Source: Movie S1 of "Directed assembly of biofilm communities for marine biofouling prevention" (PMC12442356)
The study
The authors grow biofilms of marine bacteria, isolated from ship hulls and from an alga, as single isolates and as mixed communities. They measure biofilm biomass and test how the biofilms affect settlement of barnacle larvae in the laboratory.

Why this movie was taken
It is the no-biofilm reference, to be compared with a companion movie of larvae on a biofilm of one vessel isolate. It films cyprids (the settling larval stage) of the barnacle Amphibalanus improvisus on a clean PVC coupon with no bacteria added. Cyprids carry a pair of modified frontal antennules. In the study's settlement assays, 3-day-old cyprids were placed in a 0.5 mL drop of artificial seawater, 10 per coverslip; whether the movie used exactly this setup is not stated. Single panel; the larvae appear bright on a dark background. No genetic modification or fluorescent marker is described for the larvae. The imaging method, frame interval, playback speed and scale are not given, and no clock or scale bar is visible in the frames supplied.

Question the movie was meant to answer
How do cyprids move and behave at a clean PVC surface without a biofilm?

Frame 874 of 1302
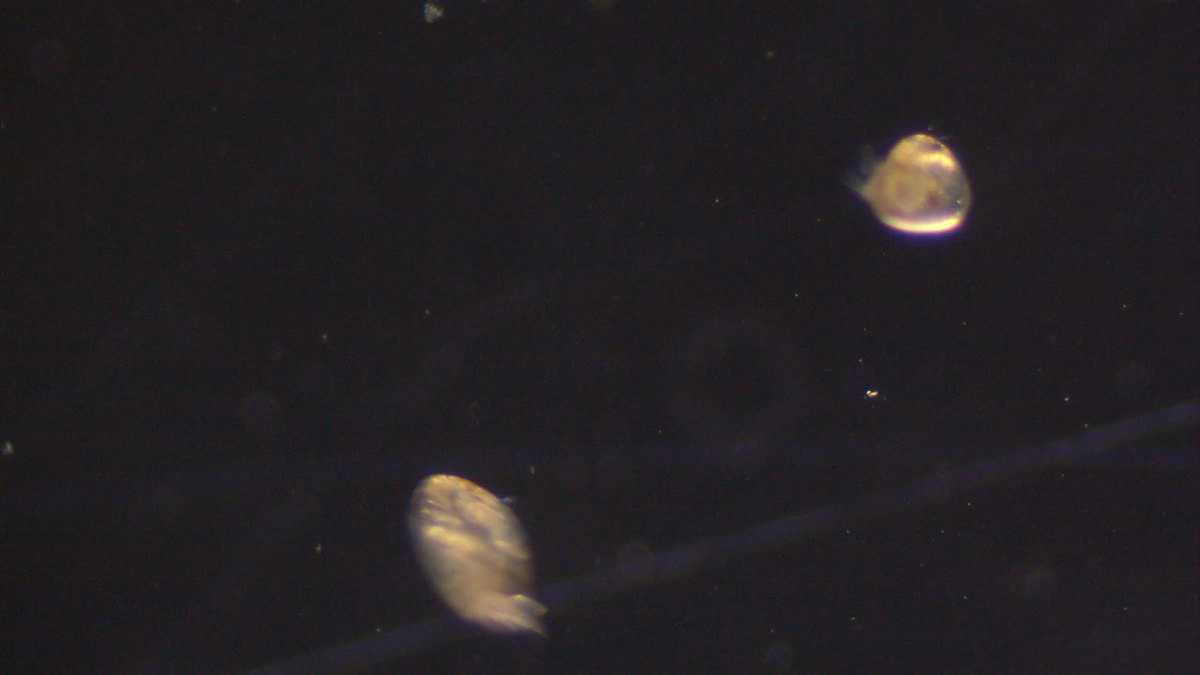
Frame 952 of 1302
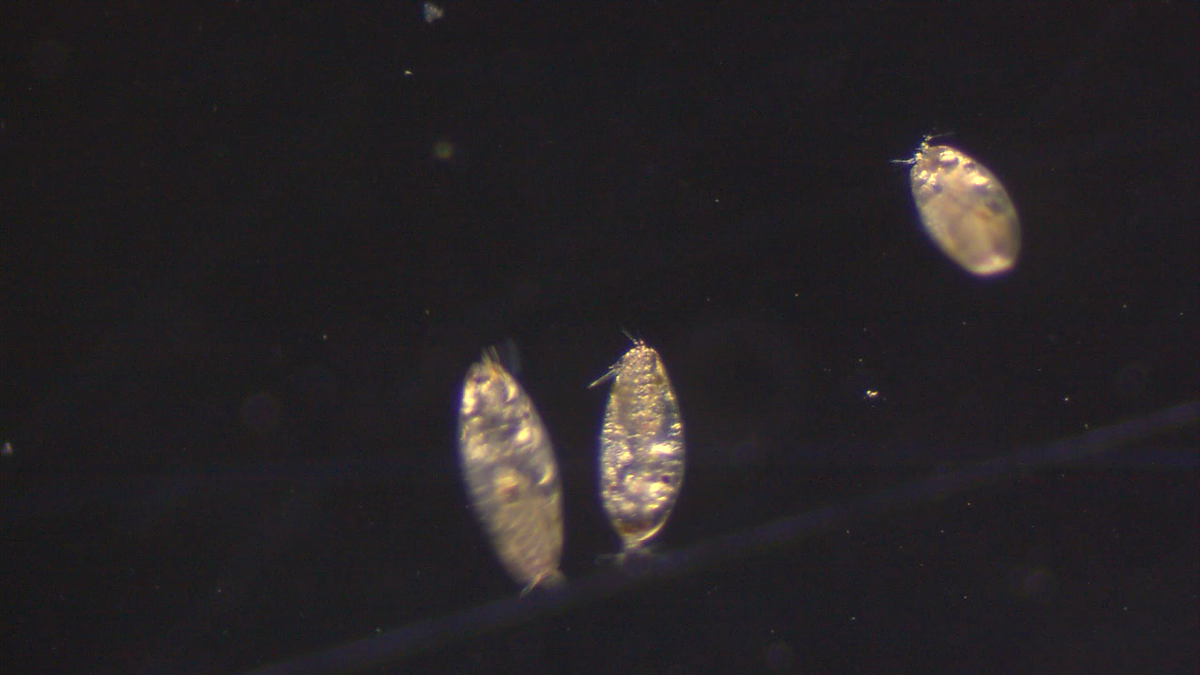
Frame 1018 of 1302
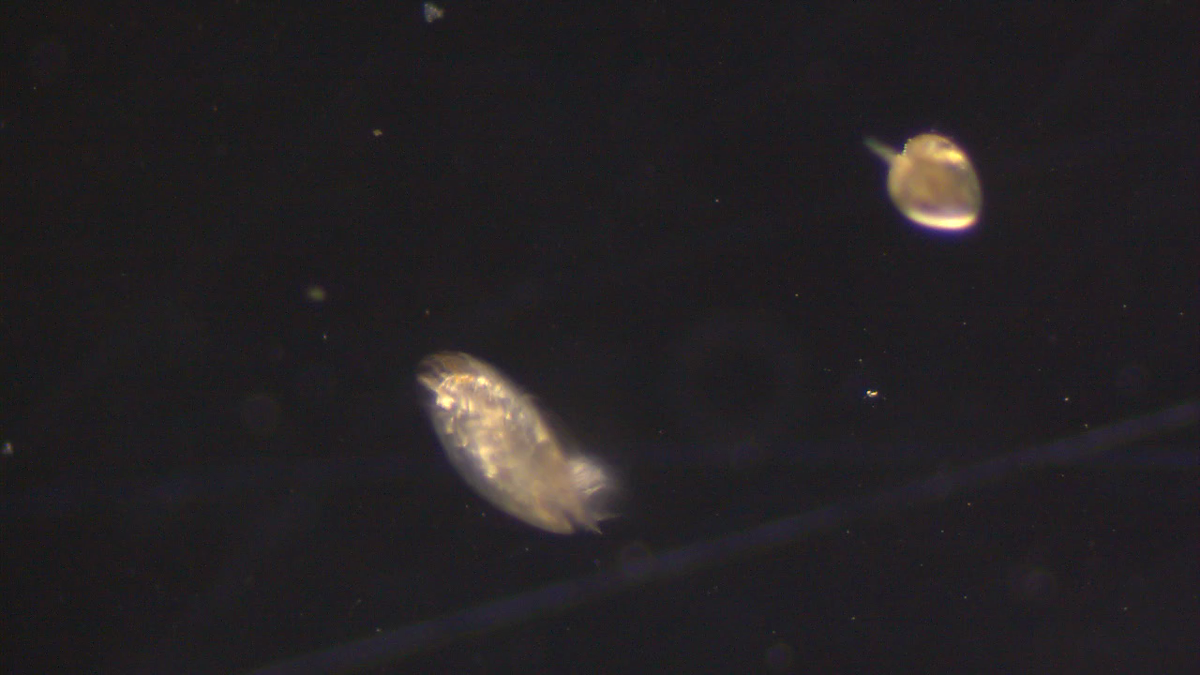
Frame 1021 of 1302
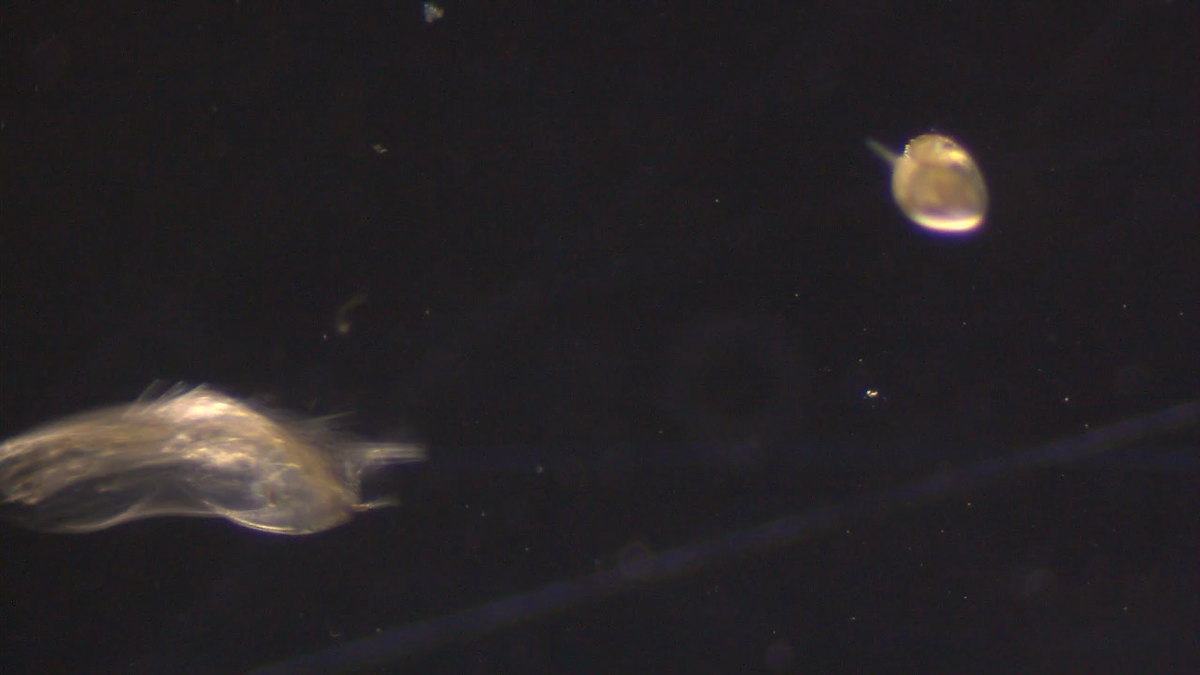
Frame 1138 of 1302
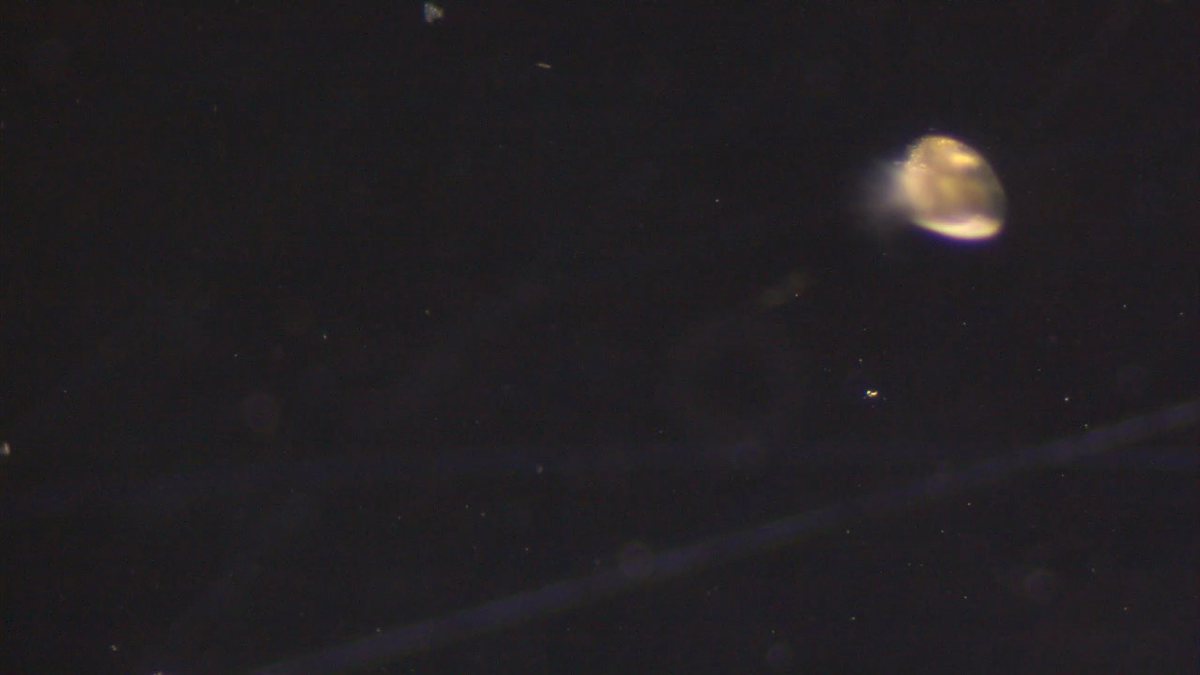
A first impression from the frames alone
The stationary larva returns to one tipped pose until a visitor touches it, then to a slightly different one. Seen: in sampled frames from about 669 to 891 the larva tips up to nearly the same outline and place, with the setal tuft to one side, even after lowering at 743 and 838-854. From 928 on the tipped body sits roughly a tenth of a body length away, has a more oval outline, and carries its tuft at a different angle. It returns to this new pose after lowering at 952 and again after 1141-1151. The head-end tips seem to stay in nearly the same place in the lowered frames before and after. The change falls between 891 and 928, spanning the visitor's head-end contact described in the notes. Inference: the two discs may set a repeatable pivot geometry, and the encounter may have reset one disc or the twist of an antennule without a full release. The notes record the hold surviving but not the lasting change of pose. It is one event in one animal, so coincidence with an ordinary re-step is quite possible.

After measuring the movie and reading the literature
Anchored barnacle larva's resting pose shifts after bump
One barnacle larva gripping one spot kept returning to the same tipped-up pose; around a single bump from another larva it switched to a slightly turned pose, with its feeler tips moved by no more than about one percent of its length, and then kept returning to that new pose.

What cannot be tested comes first. This is one larva and one contact, so cause is inferred; the discs are not resolved; and the companion movie has no contact to compare.

Barnacle cyprids explore by gripping with two antennules and swinging the body above them. Here one larva stays at one spot on clean PVC from about frame 600 to the end, mostly tipped up, sometimes lowering its body and rising again.

The reader's observation holds. With the substrate still to under 0.1 px, the right carapace edge of the tipped larva lies at 959-972 px before a visitor's contact and 979-1001 px after, about a tenth of a body length. Three of three measures change between frames 895 and 922. Tipped images correlate at 0.98 or better within 646-892, 0.99 or better within 970-1300, and only 0.64-0.77 between them. Three of three earlier separated dips return to the first pose; two of two later ones end in the second family.

Several measurements make it less tidy. The larva first holds an intermediate, higher pose (925-943), reaching the lasting form only after the next dip, and drifts slowly later. During contact the frames do not switch in order: 907, 913 and 919 match the later form, but 910 and the blurred 916 match the earlier one slightly better. The switch is settled by 919; its exact moment is not known. The lowered body is also slightly turned afterwards.

The antennule tips, clear only when the body is lowered, nearly keep their places. The left shows no consistent shift; the upper lies 1-3 px to the right in all four later frames compared with all four earlier ones. At 907-913 they look pulled in. So there is no large relocation, but a brief release or small reseating of one antennule is possible, and the bright tips may be setae.

The best account is a body turned about nearly fixed footholds by the push or by the larva's own reaction. Nearest known work, PMC3708932, shows antennules twisting about 70° on an attached disc and a secure disc used as pivot; it does not explain a lasting change. The reader's 'reset disc' is one option; altered joint or muscle posture fits about as well. The larva may even be newly cemented (PMC3364257). Coincidence stays at about 20%: one event among six dips, and another anchored larva drifts without identified contact.

The paper, supplement and Fig 7 describe only inspection and settlement percentages. Seven searches found no contact-triggered pose switch. It is a measured anecdote.

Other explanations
1. Spontaneous small re-step or posture change that coincided (about 20%).
- For: 1 event in 6 dips; the upper tip moved slightly; another anchored larva's edge drifts about 10-18 px over frames 100-580 with no identified contact, though it is cropped by the frame.
- Against: that drift is gradual, while this is a step inside an 18-frame contact window.

2. Brief release of one or both antennules and re-planting on nearly the same spot (about 30%; overlaps with the best explanation).
- For: tips look pulled in at 907-913; upper knot ends 1-3 px away.
- Against: the left tip returns without consistent shift, which is a close coincidence after full release. The bright tips may be setae rather than discs, so not excluded.

3. Newly cemented larva moving about a glued point (about 15% as a state; compatible with a pose change).
- For: PMC3364257 says such larvae keep the same body movements and are hard to tell apart if adhesive is not seen.
- Against: nothing in the film decides it.

4. Only the thorax or setal tuft changed (<5%). Against: opposite carapace edge and rim shift 19-24 px.

5. Stage drift, focus or segmentation (<2%). Against: still speck and unaligned image comparison.

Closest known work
NEAREST: PMC3708932 (opened, passages and a 12,000-character block), high-speed study of cyprid discs. Same: in inspection one antennule is a secure pivot, and an antennule can twist about 70° around its attached disc before peeling. Different: no lasting, revisited pose and no larva-larva contact in the parts read. Left as new: one instance of a repeatable pose and its switch around a contact.

PMC3364257 (opened, passages), B. amphitrite metamorphosis. Same: cemented cyprids still move the whole body about a fixed point. Different: no reset by a neighbour.

PMC5378130 (opened, passages), tracking. Same: inspection defined as one end fixed while the other oscillates. Different: no pose change after contact found.

PMC9254672 (opened, passages), coral barnacle settlement; nothing matching in the passages.

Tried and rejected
- First speck windows missed the specks; repeated with a correct speck.
- Ellipse angle is unusable before contact because the outline is nearly round.
- Edge and rim values during contact are contaminated by the visitor; 898-916 excluded.
- Tip templates fail in raised or blurred frames; only fully lowered frames used. Left-tip sub-pixel matching jumps between two peaks in some frames (838, 1150), so only 'no consistent shift' is claimed.
- Template difference in a check is confounded with tilt; matched-height comparison was added to time the switch and gave a non-monotonic result. Many of its best pre/post matches sit at the search limit, so it is only a guide.
- My earlier claim that the turn was complete inside contact is narrowed to 'settled by 919'; my earlier claim of unmoved tips is narrowed because the upper knot moved 1-3 px.
- Tip matching for the top-left larva failed (scores about 0.5), so it is a weak control.
- Seconds and micrometres cannot be given.

